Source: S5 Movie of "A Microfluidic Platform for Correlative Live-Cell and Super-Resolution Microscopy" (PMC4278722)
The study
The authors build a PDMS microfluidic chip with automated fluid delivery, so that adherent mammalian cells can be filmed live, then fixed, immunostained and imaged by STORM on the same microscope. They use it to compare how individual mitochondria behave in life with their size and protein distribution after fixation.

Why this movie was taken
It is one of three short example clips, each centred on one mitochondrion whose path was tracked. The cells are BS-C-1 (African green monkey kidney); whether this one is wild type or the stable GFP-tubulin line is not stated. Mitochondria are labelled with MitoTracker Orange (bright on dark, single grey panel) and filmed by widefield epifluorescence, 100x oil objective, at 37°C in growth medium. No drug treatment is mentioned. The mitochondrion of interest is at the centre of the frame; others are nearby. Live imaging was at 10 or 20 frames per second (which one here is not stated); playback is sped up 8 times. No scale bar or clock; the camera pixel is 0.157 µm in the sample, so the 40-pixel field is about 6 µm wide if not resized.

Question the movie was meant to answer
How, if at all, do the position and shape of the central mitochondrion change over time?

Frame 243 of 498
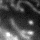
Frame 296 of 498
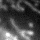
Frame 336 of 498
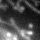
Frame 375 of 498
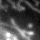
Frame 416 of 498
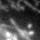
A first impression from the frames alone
A thin mitochondrial tubule extends to another tubule, turns, and keeps advancing along it at a similar pace. Seen: the thin tubule is faint or absent before about frame 315, reaches the curved tubule by about 336, and the curved tubule then brightens progressively toward the cluster until about 361-370. A fork remains afterwards. The earlier notes put both stages at about 1-1.3 µm per 20 frames. Established: motors can draw thin mitochondrial tubules along microtubules. Inference: the tip is pulled along a track that the curved tubule also follows, so one mitochondrion serves as a visible guide to another's path. An alternative is fusion followed by content spreading, but a front at steady pace fits that less well than a pulled tip, because diffusive spreading should slow with distance.

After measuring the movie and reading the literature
Mitochondrial tubule tip tracks along another mitochondrion
In one filmed event, a thin finger of one mitochondrion reached the side of another, bent, and kept advancing along it towards a cluster at about 1 to 1.4 micrometres per second (if filmed at 20 frames per second), as if both lay on the same track.

Microtubules, fusion and depth were not imaged, so the cause below is inferred from one event.

The event itself is real. In S5 Movie, away from the tracked round mitochondrion, a thin tubule enters from the cell-body side at about frame 312, reaches the flank of a curved tubule at about 337, and added signal then progresses down that tubule to about 363. Onset times increase steadily over about 3.3 µm. With the 0.157 µm pixel and the 20 fps implied by Fig S4, the tip travels at 1.41 µm/s before contact and 1.02 µm/s after. 'Similar pace' is thus only approximate: the whole path shows significant slowing, although neither leg alone does.

Two features favour a pulled tip over diffusing dye. Position is linear in time on each leg (residuals 9 to 14 times smaller than for a square-root law), and the front stays sharp. The detector finds this front once on the curved tubule, at seven times the score of the next candidate, and nothing comparable on a neighbour. Neighbouring structures do not change in step, so focus is an unlikely cause.

Other measurements do not fit simple overlap. Less signal is added on the curved leg than on the thin leg. The free-end arm, away from the front, gains about 20 grey levels at frames 343-357, without an ordered front and after an earlier slow rise. The added signal just past the join later fades, partly through movement. Fusion during or after the run, or directed flow of content, is not excluded.

The best reading is a tubule drawn by motors along a path that also carries the curved mitochondrion. Fig 3 shows mitochondria along microtubule bundles in another field, which makes a shared track ordinary. Guidance of one mitochondrion by the other is untested.

The pattern is clear in 1 of 5 movies and partial in one more, S1, where the front is lost at the join and one stretch brightens out of order. S2-S4 show none in sampled frames, which is weak evidence.

The source paper does not mention the tubule in the passages, figures or supplement read. Fast thin tubules driven by KIF5B along microtubules and then fusing are known, and kinesin pulling is enough to make them. Two likely closer papers could not be opened. What remains is one well-resolved case of a known behaviour, with one detail: the tip turns at contact and runs on.

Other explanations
1) Fusion at contact, then spread of dye with no moving tip (about 10%). For: both arms of the curved tubule gain signal after contact; the front slows on crossing the join; a fork remains. Against: on the curved leg the front is linear and does not broaden, and no ordered front runs to the free end. Directed flow of content, unlike diffusion, is not excluded by linearity. 2) Tip pulled along AND fused at or after contact (perhaps 15%, included in the best explanation). For: free-end brightening and lasting fork. Against: that arm was already brightening since about frame 175, so refocusing or shape change may suffice. 3) Tubule tilting into focus (under 5%). Against: sequential onsets over about 3.3 µm with a bend, and steady neighbours. 4) Growing microtubule end dragging the tubule (about 5%). Against: 1 µm/s exceeds usual microtubule growth (established knowledge; conditional on 20 fps, weaker at 10). 5) A whole long mitochondrion sliding in rather than a tubule drawn from a body: not separable, since its rear is outside the field; this is also motor transport.

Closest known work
Nearest opened: PMC7478960 (passages; Qin 2020), KIF5B-driven mitochondrial dynamic tubulation: thin tubules rapidly extended and retracted along microtubules, which then fuse into the network. Same: fast thin tubule reaching other mitochondria. Left as new: the tip turning at contact and running on along the second mitochondrion, which the passages read do not describe. Its cited earlier MDT paper was not read (one id tried, PMC4650629, not in the open collection). PMC10998583 (opened, passages): kinesin pulling draws thin tubules that can break; no running along a neighbour in the passages read. PMC9626967 (opened, passages): review of kiss-and-run fusion. Liu 2009 (PMC2771091), on motility and kiss-and-run, could not be opened and may describe mitochondria moving past each other in contact. PMC7090928 (search abstract only): tubules drawn by growing microtubule ends, for ER and in vitro. The novelty search is therefore incomplete.

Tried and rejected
A first front fit on a fixed thin path gave about 3 µm/s; it was biased because the tubule drifts sideways near the frame edge, and was replaced by a path on difference images. Focus change and display scaling were rejected with control regions. A spreading front into the free-end arm was tested row by row; no ordered sequence was found, though the gain itself is real and unexplained. Late Gaussian fits near the fork were not used, because two tubules share the window.

